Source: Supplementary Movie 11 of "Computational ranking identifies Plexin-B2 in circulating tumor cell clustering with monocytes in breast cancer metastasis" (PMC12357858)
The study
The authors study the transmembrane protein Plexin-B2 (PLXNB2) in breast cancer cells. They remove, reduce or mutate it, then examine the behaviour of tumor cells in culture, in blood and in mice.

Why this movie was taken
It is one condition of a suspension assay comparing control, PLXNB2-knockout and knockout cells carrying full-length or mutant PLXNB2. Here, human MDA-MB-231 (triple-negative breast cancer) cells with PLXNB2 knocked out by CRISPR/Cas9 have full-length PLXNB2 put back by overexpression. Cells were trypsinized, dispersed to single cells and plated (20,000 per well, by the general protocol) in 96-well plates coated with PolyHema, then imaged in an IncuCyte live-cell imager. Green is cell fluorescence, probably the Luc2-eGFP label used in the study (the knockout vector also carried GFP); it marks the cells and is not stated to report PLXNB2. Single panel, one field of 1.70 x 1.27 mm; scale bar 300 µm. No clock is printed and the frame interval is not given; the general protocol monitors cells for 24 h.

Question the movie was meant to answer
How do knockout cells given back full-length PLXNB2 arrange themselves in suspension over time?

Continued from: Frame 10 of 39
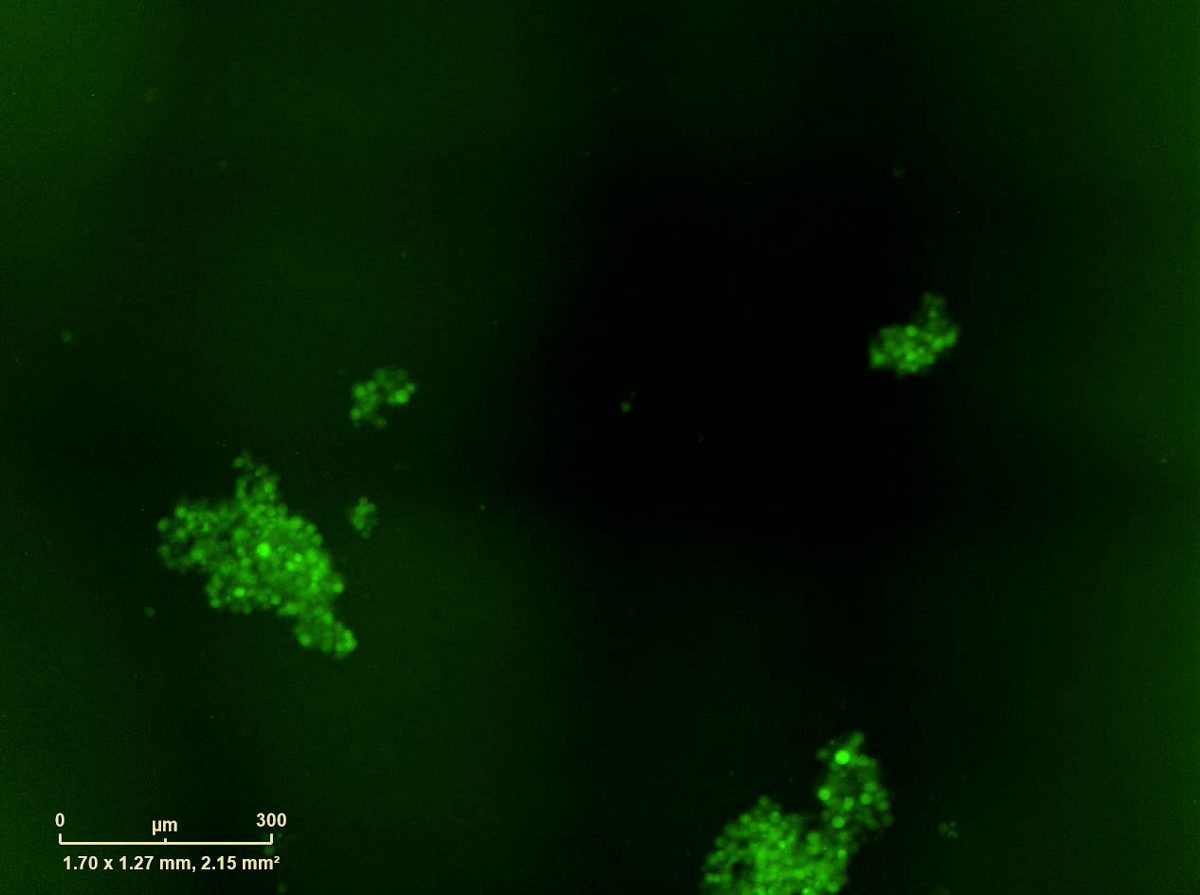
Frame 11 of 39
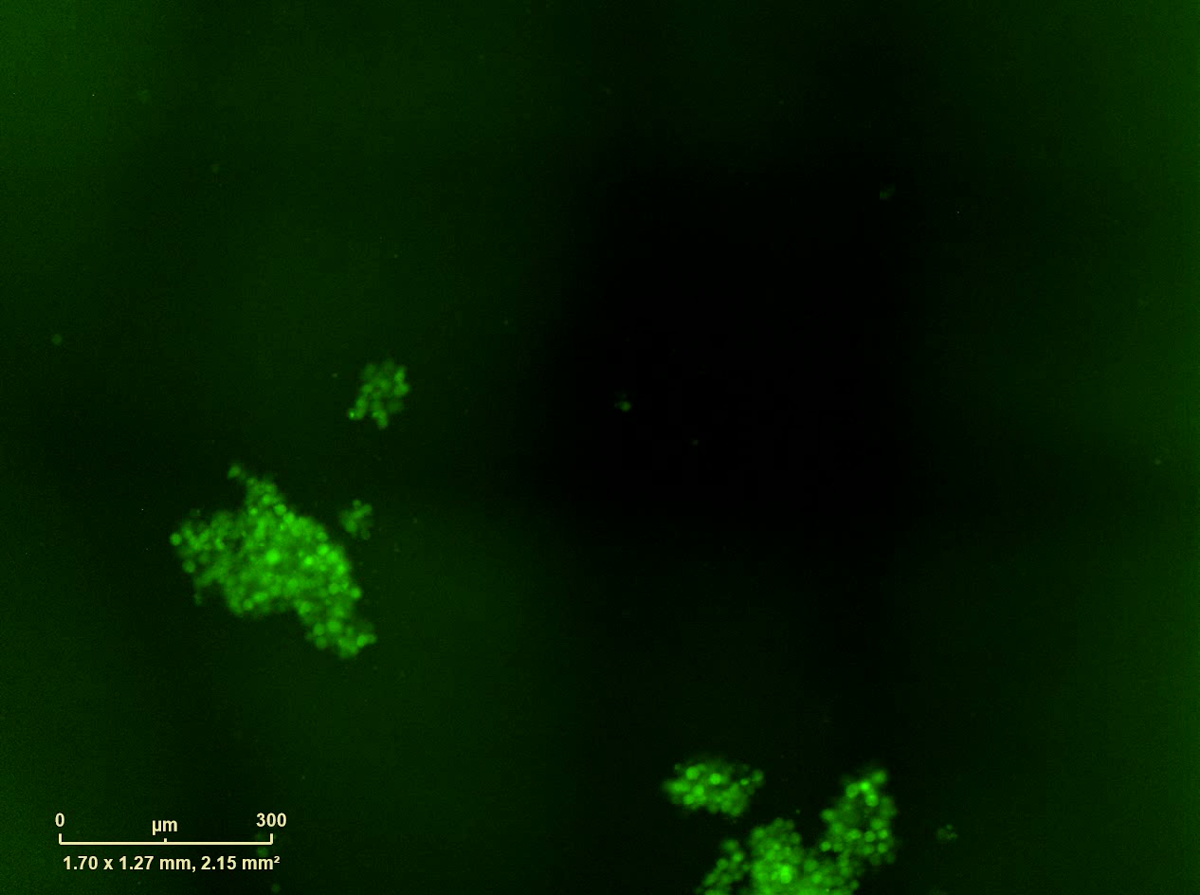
An island of cells has reached the raft's edge, probably the upper right one carried about 700 µm in a single interval. That island has vanished from its place and a similar-sized, flatter group now lies beside the raft, although an arrival from outside the field is possible. Nearby specks and the small clump beside the raft barely moved, so a local current is likelier than a general drift. A narrow gap remains, so cell adhesion has not yet clearly captured it.

The left island continues to consolidate: the waist between body and tail has filled, making the tail a broad extension of the body. Widening contacts under cortical tension fit this trend, though a small rotation could help. The curved cluster above has closed again into a compact clump, confirming that small groups deform reversibly. The raft's right arm remains attached as it settles with the raft. Most cells are still individually distinct, so compaction remains partial.

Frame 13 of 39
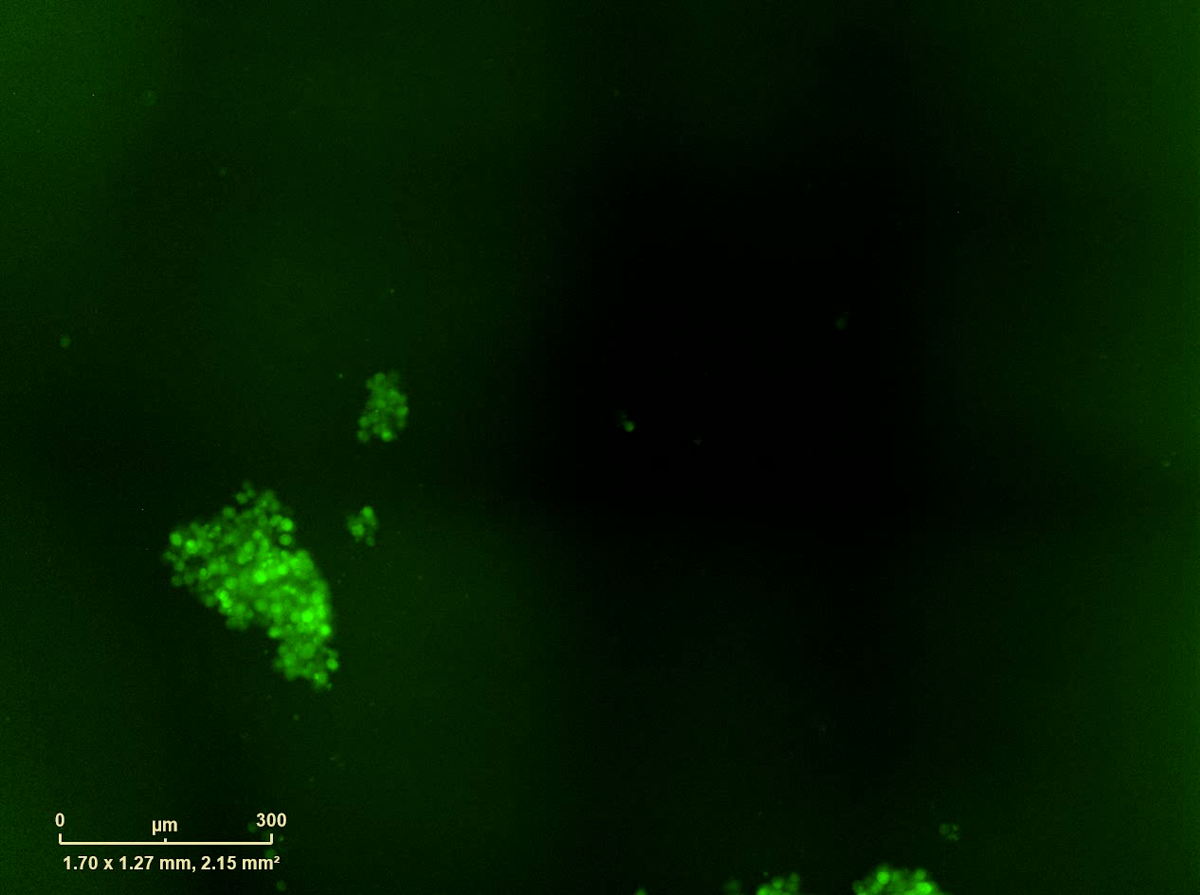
The left island is holding together but still bends at its tail, so its consolidation is incomplete. A notch reopened between tail and body, then the tail swung under the body and the notch narrowed again. My last note was therefore too firm: that waist had not filled permanently, and rotation probably explained part of its apparent widening. The thin projection at the top has drawn into a broader shoulder, but cells there are distinct, with gaps between them, while the lower body remains dense. Cohesion thus varies within one aggregate, probably because its parts differ in contact or layering.

The small clump beside the island has still not joined it, and the gap has widened from about 20 to 65 µm as the island turned. Without a foothold, cells apparently need a chance encounter before adhesion can act.

The raft has mostly drifted out of view, leaving capture of the neighbouring island unresolved.

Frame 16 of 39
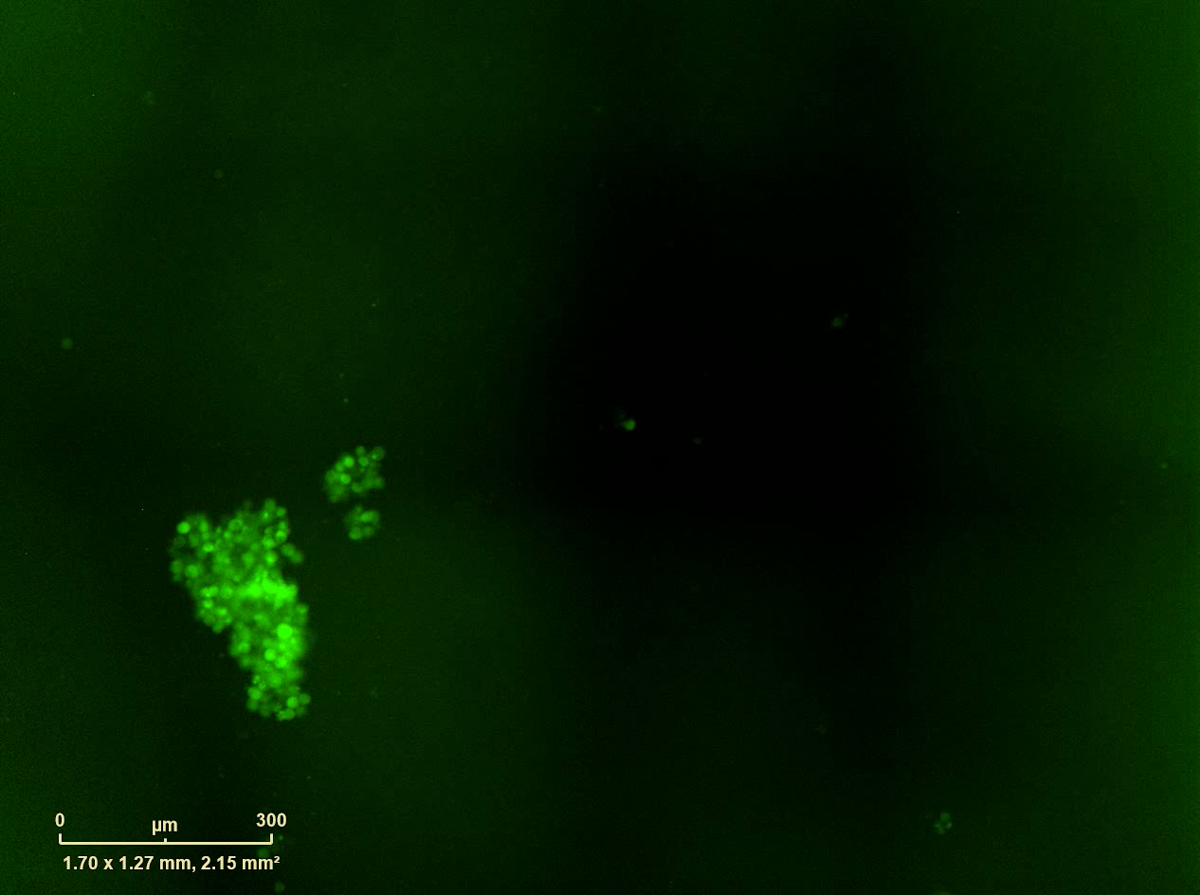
The two small clumps are now close enough for adhesion to act, although a narrow gap shows they have not clearly joined. The upper clump moved about 85 µm in the last interval alone while the lower one stayed put, so a local current probably brought them together. The travelling clump also loosened into an open curve again; its cells hold together but their contacts still allow rearrangement. A lone cell seen below it for two frames is no longer separate, and probably joined one of the clumps. Whether it had been shed by the upper clump or drifted in is unclear.

The left island's tail swung into line beneath the body without breaking, again showing that its contacts bear load while letting it bend. Its upper part remains a loose mesh of round cells, and the island is not appreciably smaller. Its brighter middle probably reflects stacked cells. Cohesion thus persists with little further compaction. The raft is now out of view, so its later assembly cannot be followed.

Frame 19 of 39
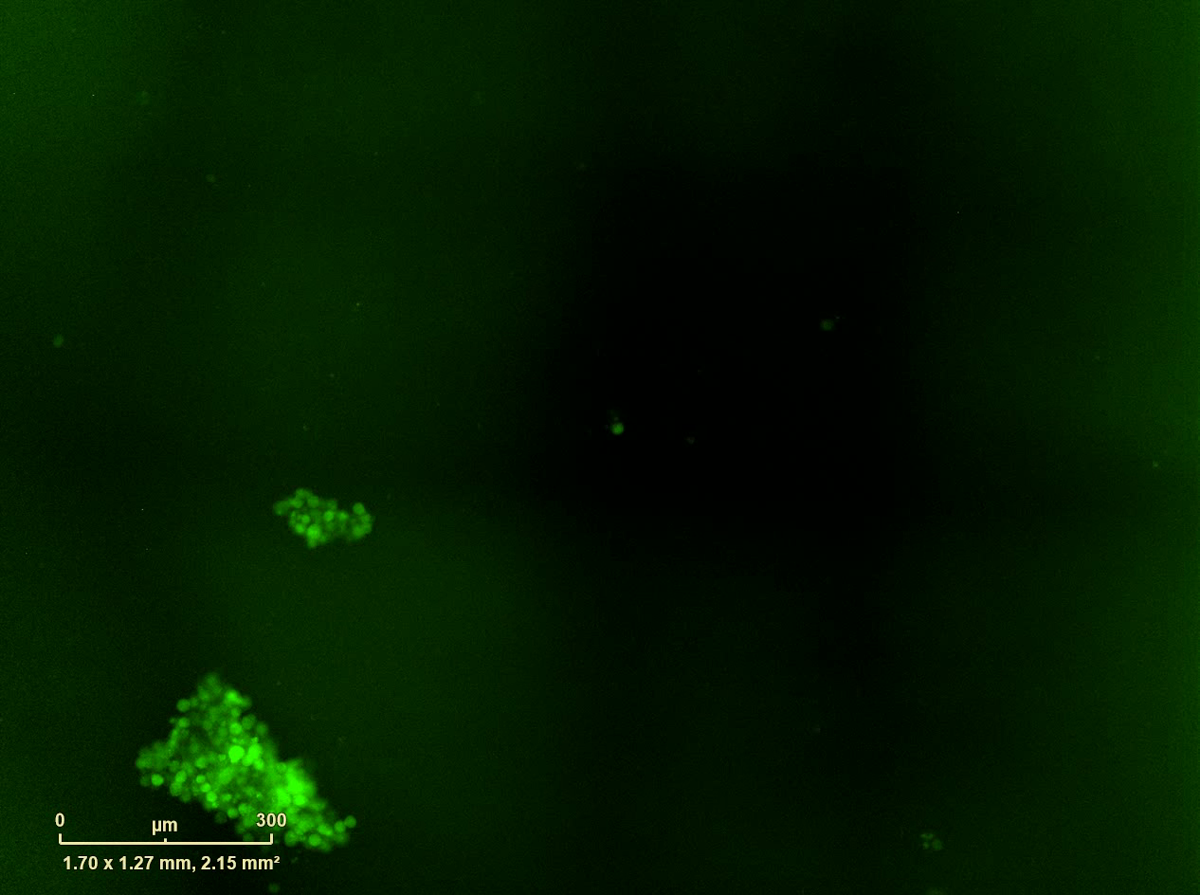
The two small clumps have now joined, and this is the clearest capture so far. Their gap closed within one interval, and the pair has stayed together since, even while turning by roughly a right angle and drifting about 75 µm. A bond that survives turning must be carried by cell adhesion, not by chance proximity; current probably only supplied the meeting. A narrowing still marks the join and the cells remain round, so contacts hold the clumps together but have not yet remodelled them into a sphere.

The left island was carried about 210 µm in the last interval, much farther than the joined pair, so local currents are separating these aggregates before they can meet. It travelled as one unit, its dense tail now angled outward and its loose upper lobes rearranged into a broad wedge. Its overall length is little changed, so cohesion still outpaces compaction. Without the knockout alongside, PLXNB2's share in this adhesion cannot be judged.

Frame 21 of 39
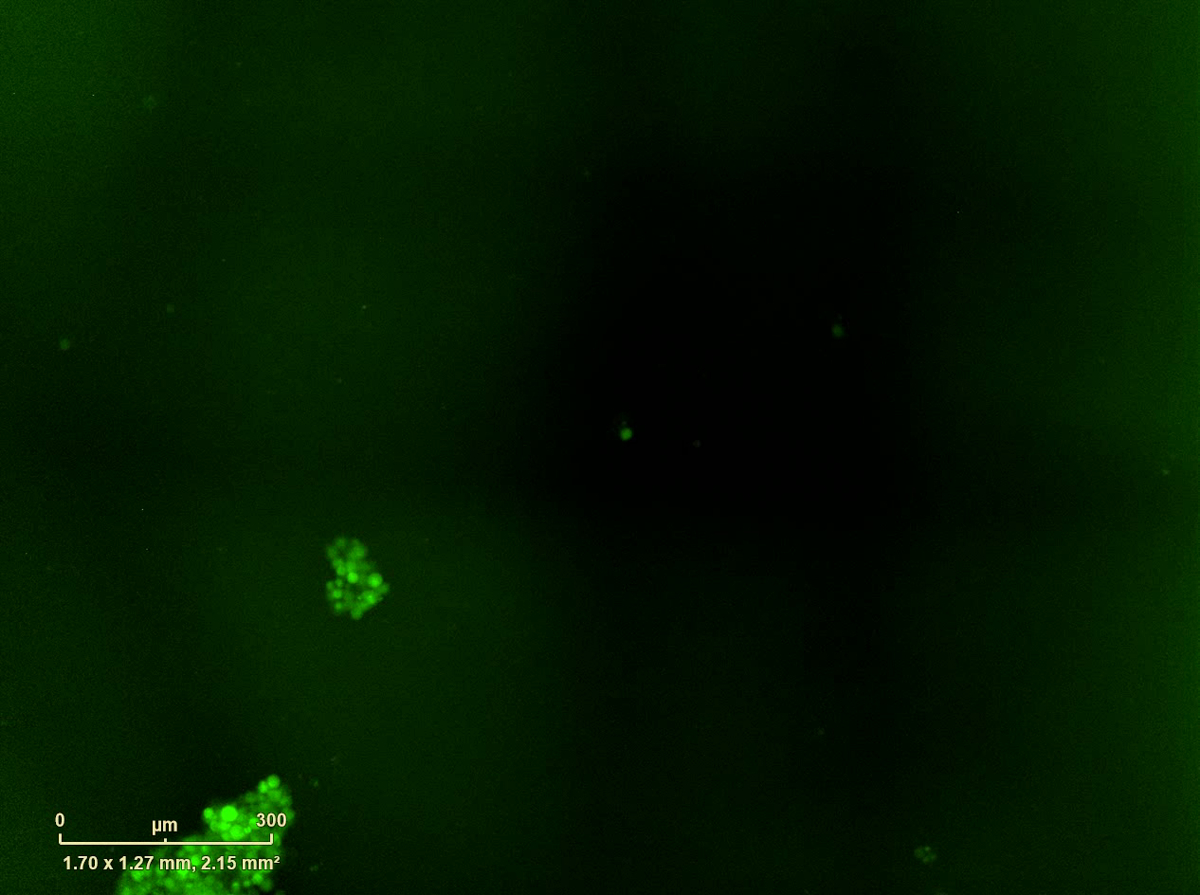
The newly joined pair is settling into a single cluster, with its two parts now lying more side by side than end to end. It turned while drifting about 100 µm, shortened from about 140 to 120 µm and became broader. The contacts made at capture therefore hold through continued rotation, and cells at the join probably gained new neighbours as the parts folded together. A notch still marks one side, and the cells remain round with gaps between them. Adhesion has thus strengthened the union without firm compaction, and a change of tilt could account for some of the shortening.

The left island kept rotating and then slid partly out of view, so its smaller visible area is not contraction. The arm now pointing upward is probably its dense tail, carried round with the body. Isolated cells nearby shifted by only about a cell diameter, so this again looks like local current moving a cohesive aggregate. The gap to the joined pair remains too wide for cell adhesion to bridge.

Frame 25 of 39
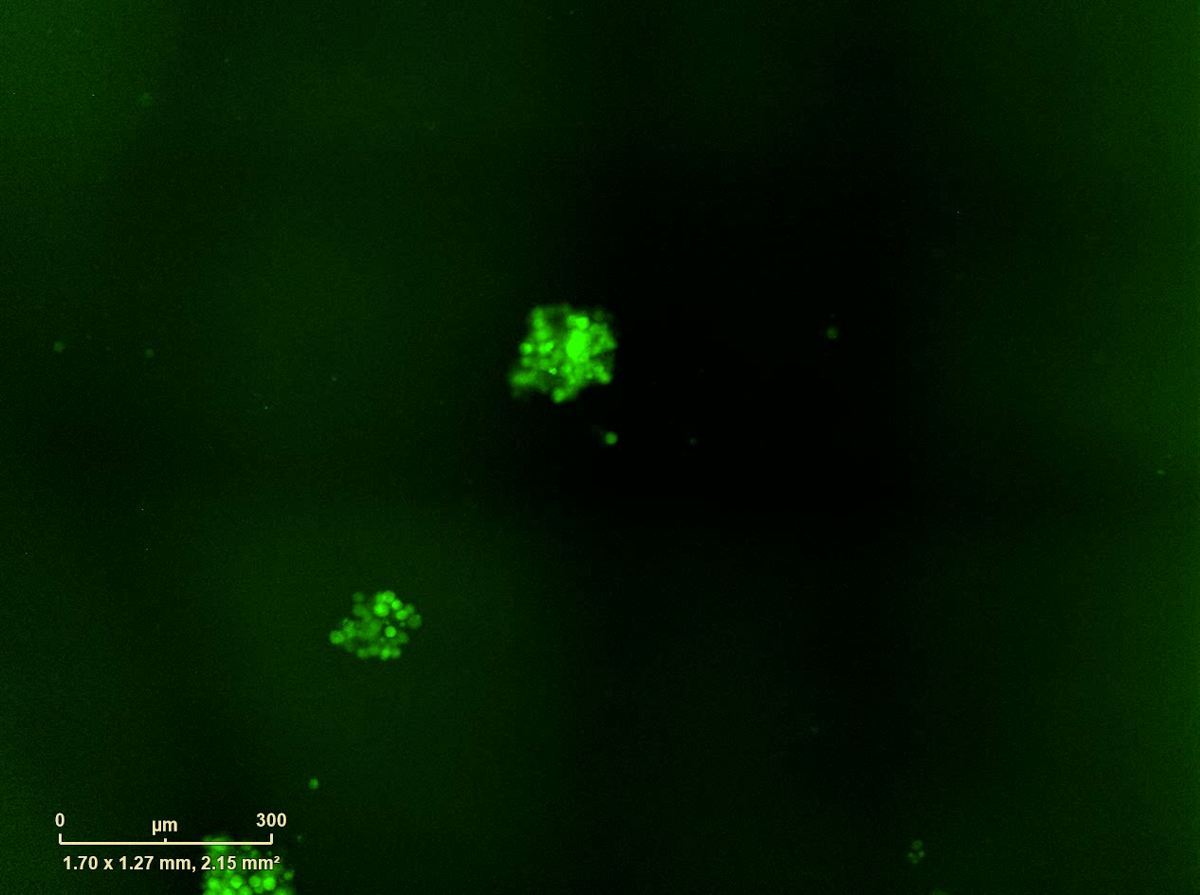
A denser aggregate has come into the field, showing that cells beyond view have also built multilayered groups. It is about 145 µm across and appeared within one interval more than 400 µm from the nearest edge, so fluid must have carried it as a cohesive unit. It may be a remnant of the raft or an island never seen before. Its cells overlap and their outlines merge at a bright middle, suggesting stacking and broader contacts, although defocus through a thick aggregate blurs outlines too. A lone cell about 50 µm away hardly moved. Large aggregates probably reach into faster fluid above the well floor, while single cells lie in slower fluid beside it.

The joined pair now behaves as one cluster. It turned early, then nearly stopped, and the notch marking its join is no longer distinct. It became rounder, then frayed slightly at its edge, with round cells and internal gaps remaining. Its cells have therefore kept rearranging without firm compaction.

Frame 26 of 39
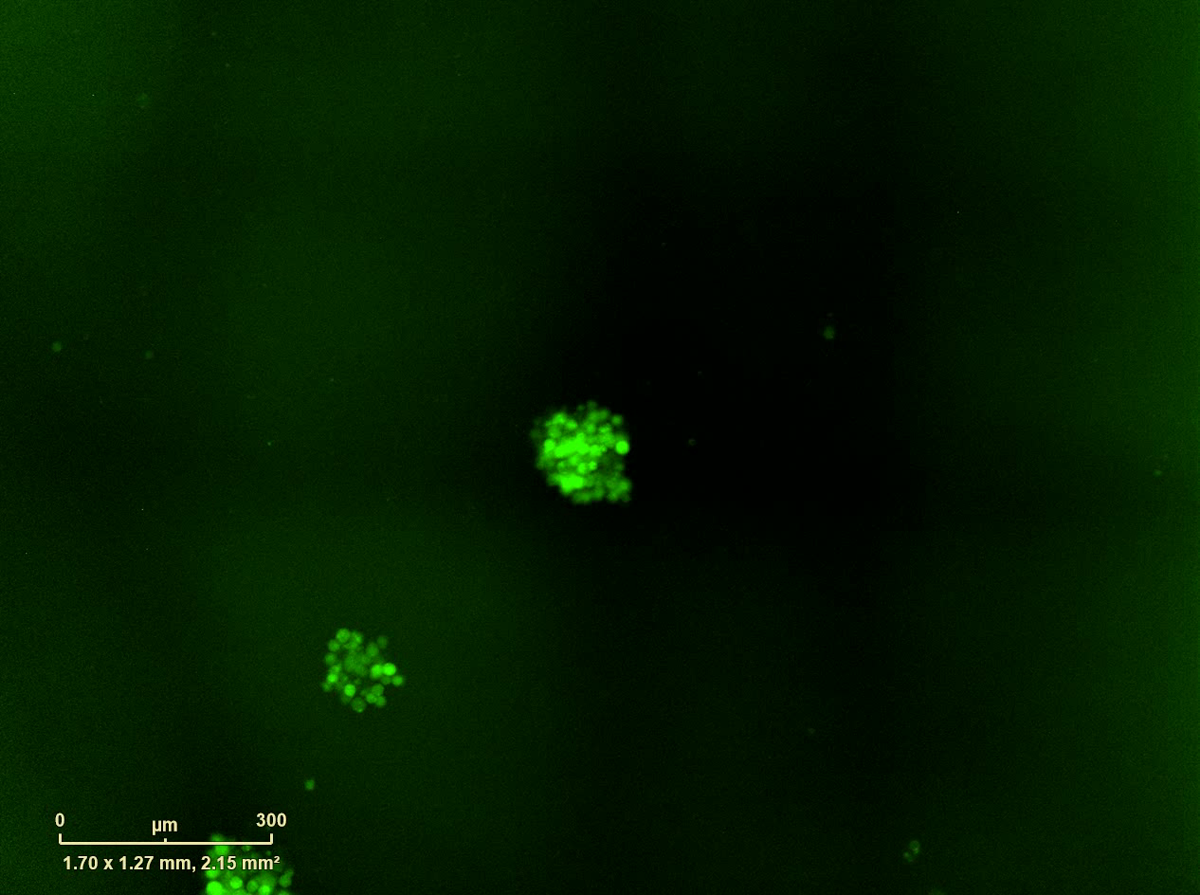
The dense aggregate has swept over the lone cell that lay in its path, and has probably picked it up. It moved about 145 µm in one interval and now covers the spot where that cell sat. The cell is no longer visible outside it, but being hidden beneath the aggregate is equally possible until the aggregate moves on. Other single cells barely shifted, while the joined cluster moved about 65 µm in roughly the same direction, which again fits a current that carries large, taller groups farther than single cells near the floor.

The aggregate also turned by roughly a right angle, its pattern of bright cells largely preserved at the same width. Contacts therefore hold neighbours together during tumbling, and turning alone explains most of the change in its outline. Individual round cells are now easier to see across it, which weakens my last reading of broad contacts: its merged outlines were probably partly stacking and focus. The joined cluster has opened into a looser rosette with internal gaps, so its cells stay attached without being firmly compacted.

